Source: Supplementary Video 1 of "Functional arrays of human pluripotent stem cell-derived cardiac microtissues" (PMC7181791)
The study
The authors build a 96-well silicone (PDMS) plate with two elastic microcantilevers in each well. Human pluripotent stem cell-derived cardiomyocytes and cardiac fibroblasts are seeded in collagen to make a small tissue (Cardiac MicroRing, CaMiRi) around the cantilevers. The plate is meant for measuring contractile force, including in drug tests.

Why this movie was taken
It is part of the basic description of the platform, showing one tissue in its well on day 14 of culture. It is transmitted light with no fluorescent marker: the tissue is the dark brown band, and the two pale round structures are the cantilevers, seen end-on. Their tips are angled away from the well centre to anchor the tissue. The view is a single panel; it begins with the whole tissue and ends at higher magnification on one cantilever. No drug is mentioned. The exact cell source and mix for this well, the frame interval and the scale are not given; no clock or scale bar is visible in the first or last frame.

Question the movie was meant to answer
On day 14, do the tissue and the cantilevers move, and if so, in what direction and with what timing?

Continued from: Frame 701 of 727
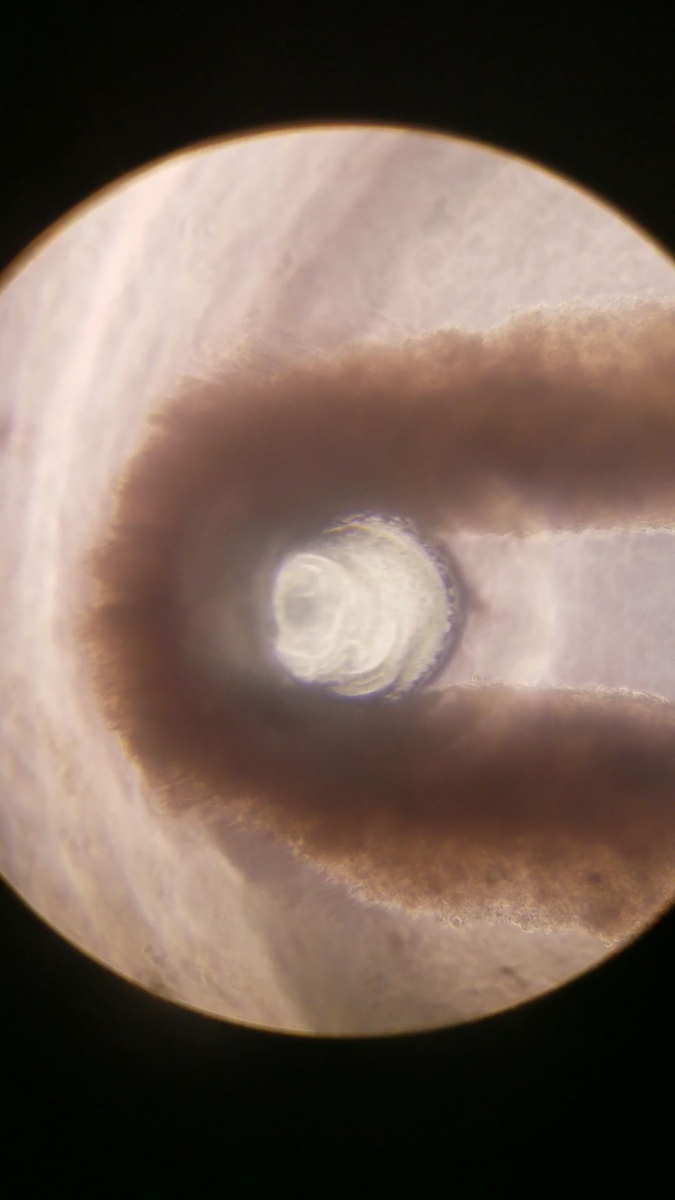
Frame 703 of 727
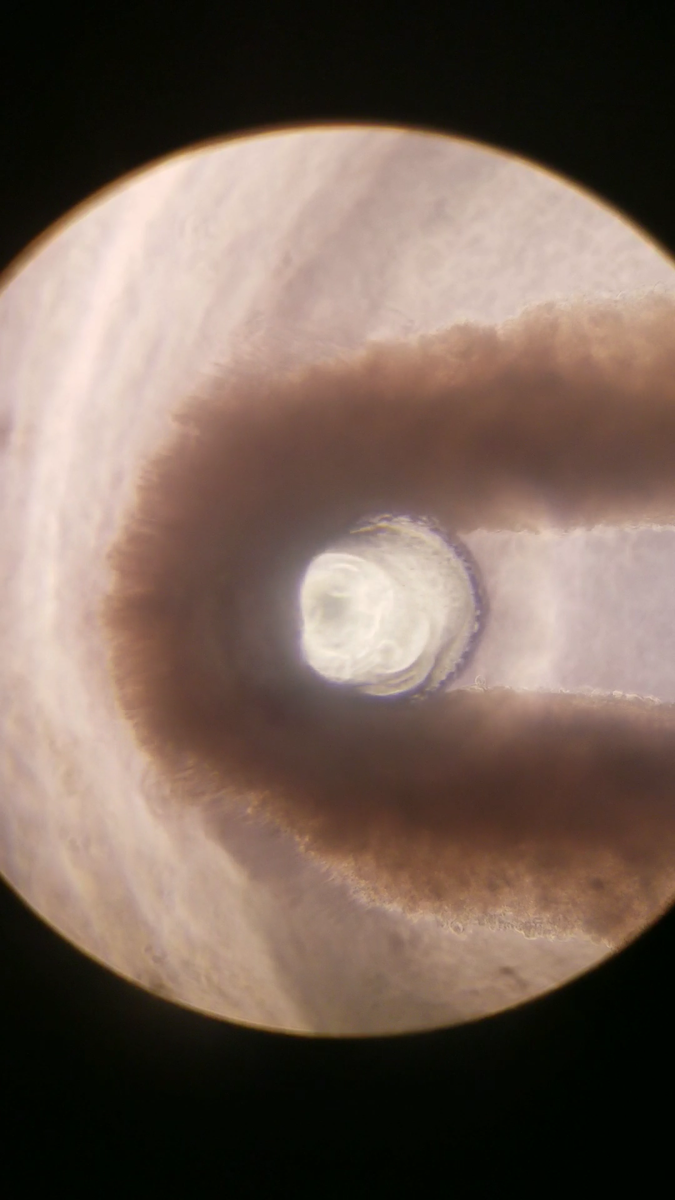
The ring contracts, confirming that frame 701 caught the start of a beat. Within two frames the cantilever tip is drawn strongly toward the well centre, with the muscle's outer edge moving almost as far, while marks on the well floor stay put. The tip's inner side travels about two-thirds as far as its outer face, so the shaft bends or tilts as it is pulled; with an unchanged floor, refocusing cannot explain the shift. Such rapid shortening fits calcium release activating cardiomyocytes around the ring nearly in unison, as in the previous beat.

Both limbs again bulge slightly outward, away from each other, supporting thickening at constant volume over a sideways shift of the ring. A faint glow through the tissue beside the tip's outer face also fades, perhaps because the angled shaft is pulled more upright or the compressed muscle blocks more light.

The 74-frame spacing from the onset near 626 now stands, strengthening the case for a fairly regular spontaneous rhythm. Peak shortening and relaxation are not yet established.

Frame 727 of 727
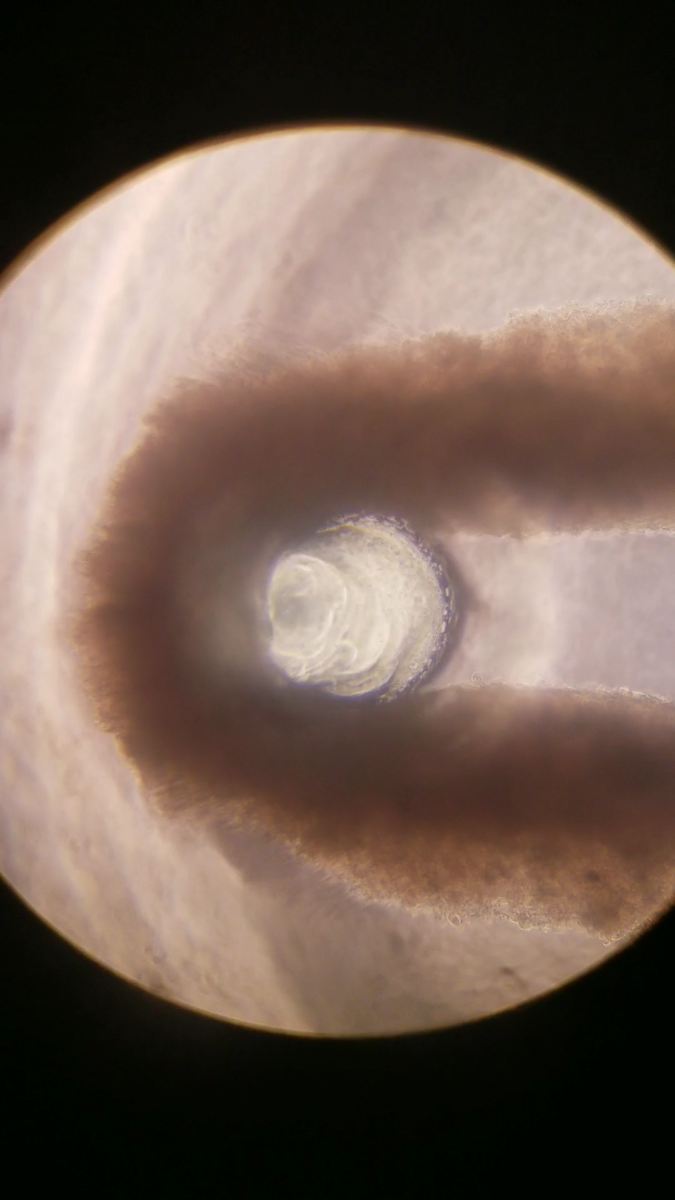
The ring reaches its shortest length, then relaxes and comes to rest, completing this beat. The cantilever tip is innermost at 705 and near it at 703 and 707, has recovered about half the distance by 711 and about 90% by 715, and gains only slightly more by 719, after which it holds still. Shortening took about five frames and recovery about 12. That asymmetry fits near-synchronous calcium release, then slower calcium clearance and cross-bridge detachment that let the bent silicone re-stretch the muscle.

The tissue's outer edge returns about four-fifths as far as the tip's outer face, and the tip's inner side about two-thirds as far, while the well floor stays put, so the shaft tilts back as well as moving. The glow beside the tip's outer face reappears, so its fading was tied to contraction. The bulging of both limbs subsides too. In each limb the outer edge had moved further than the inner edge, and the two limbs in opposite directions, so the muscle both bowed outward and thickened slightly as it shortened.

By day 14 the tissue thus beats repeatedly, probably spontaneously, with inward pulls and full recoil. The other end is out of view here, but in the earlier whole-ring views both ends moved within about a frame of each other.

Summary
Human cardiomyocytes and fibroblasts in collagen form a closed muscle ring around two elastic cantilevers. When the cardiomyocytes shorten, the limbs pull the tips toward the well centre. As calcium is probably cleared and cross-bridges detach, the bent silicone stretches the muscle back to its resting length, which collagen and fibroblasts probably help set.

The intact ring (frame 1) makes eight visible beats, beginning near frames 16, 114, 210 and 286 in the whole-well view and 480, 554, 626 and 700 at higher magnification. Each relaxes fully, with quiet rest between. The ring was at rest from about 303 to 381. From about 383 to 411 the objective was apparently changed and the muscle could not be followed, so one beat was probably hidden. No tear or slippage appeared.

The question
The movie answers most of this. Tissue and cantilevers move together, inward along the limbs, then back outward. In the first two beats both ends move in opposite directions by nearly equal amounts, shortening the distance between tips by about 8%, while the well wall stays still. At higher magnification, against a still well floor, the tip's outer face moves most, its inner side about two-thirds as far and the tissue's outer edge about four-fifths as far, so the shaft bends or tilts. The limbs bow outward and thicken slightly.

Each beat reaches its peak about five frames after onset and recovers in about 12; from half-way in to half-way out takes 9–10 frames. The ends start and peak within about a frame of each other. One trails by roughly half a frame or slightly more in both beats measured, which could be conduction or the camera's row-by-row readout. Beats begin 98, 96 and 76 frames apart, and later 74, 72 and 74, with none between. Without a frame interval, neither rate nor speed can be given. Spontaneous beating is likely, but pacing is not formally excluded.

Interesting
1. The beat interval is 96–98 frames at first, 76 once, and 72–74 at the end. The two visible beats on either side of the change of optics begin 194 frames apart, as if one beat near 97-frame spacing was hidden. The beat's own duration in frames stays the same, so a change in camera frame rate is unlikely. Pacemaking might have sped up through lamp warming or disturbance of the well, or simply vary. Confidence is high for the intervals, low for the cause. Test: record longer with a clock while controlling temperature and light.

2. Recovery is slower than shortening and ends in a small tail. Slow calcium clearance, slow cross-bridge detachment or tissue viscosity could each contribute. Confidence is high for the asymmetry, which recurs in every beat measured, and low for its cause. Test: record calcium and displacement together, alter SERCA activity, and stretch tissue with myosin inhibited.

3. The outer surface at the bend carries a fine, outward-pointing fringe (565, 727), whereas the limb edges look granular. Fibroblasts or collagen may be organised differently where tissue presses on silicone. Confidence is moderate for the texture, low for its identity. Test: image collagen by second-harmonic generation, and stain for vimentin and sarcomeric actinin.

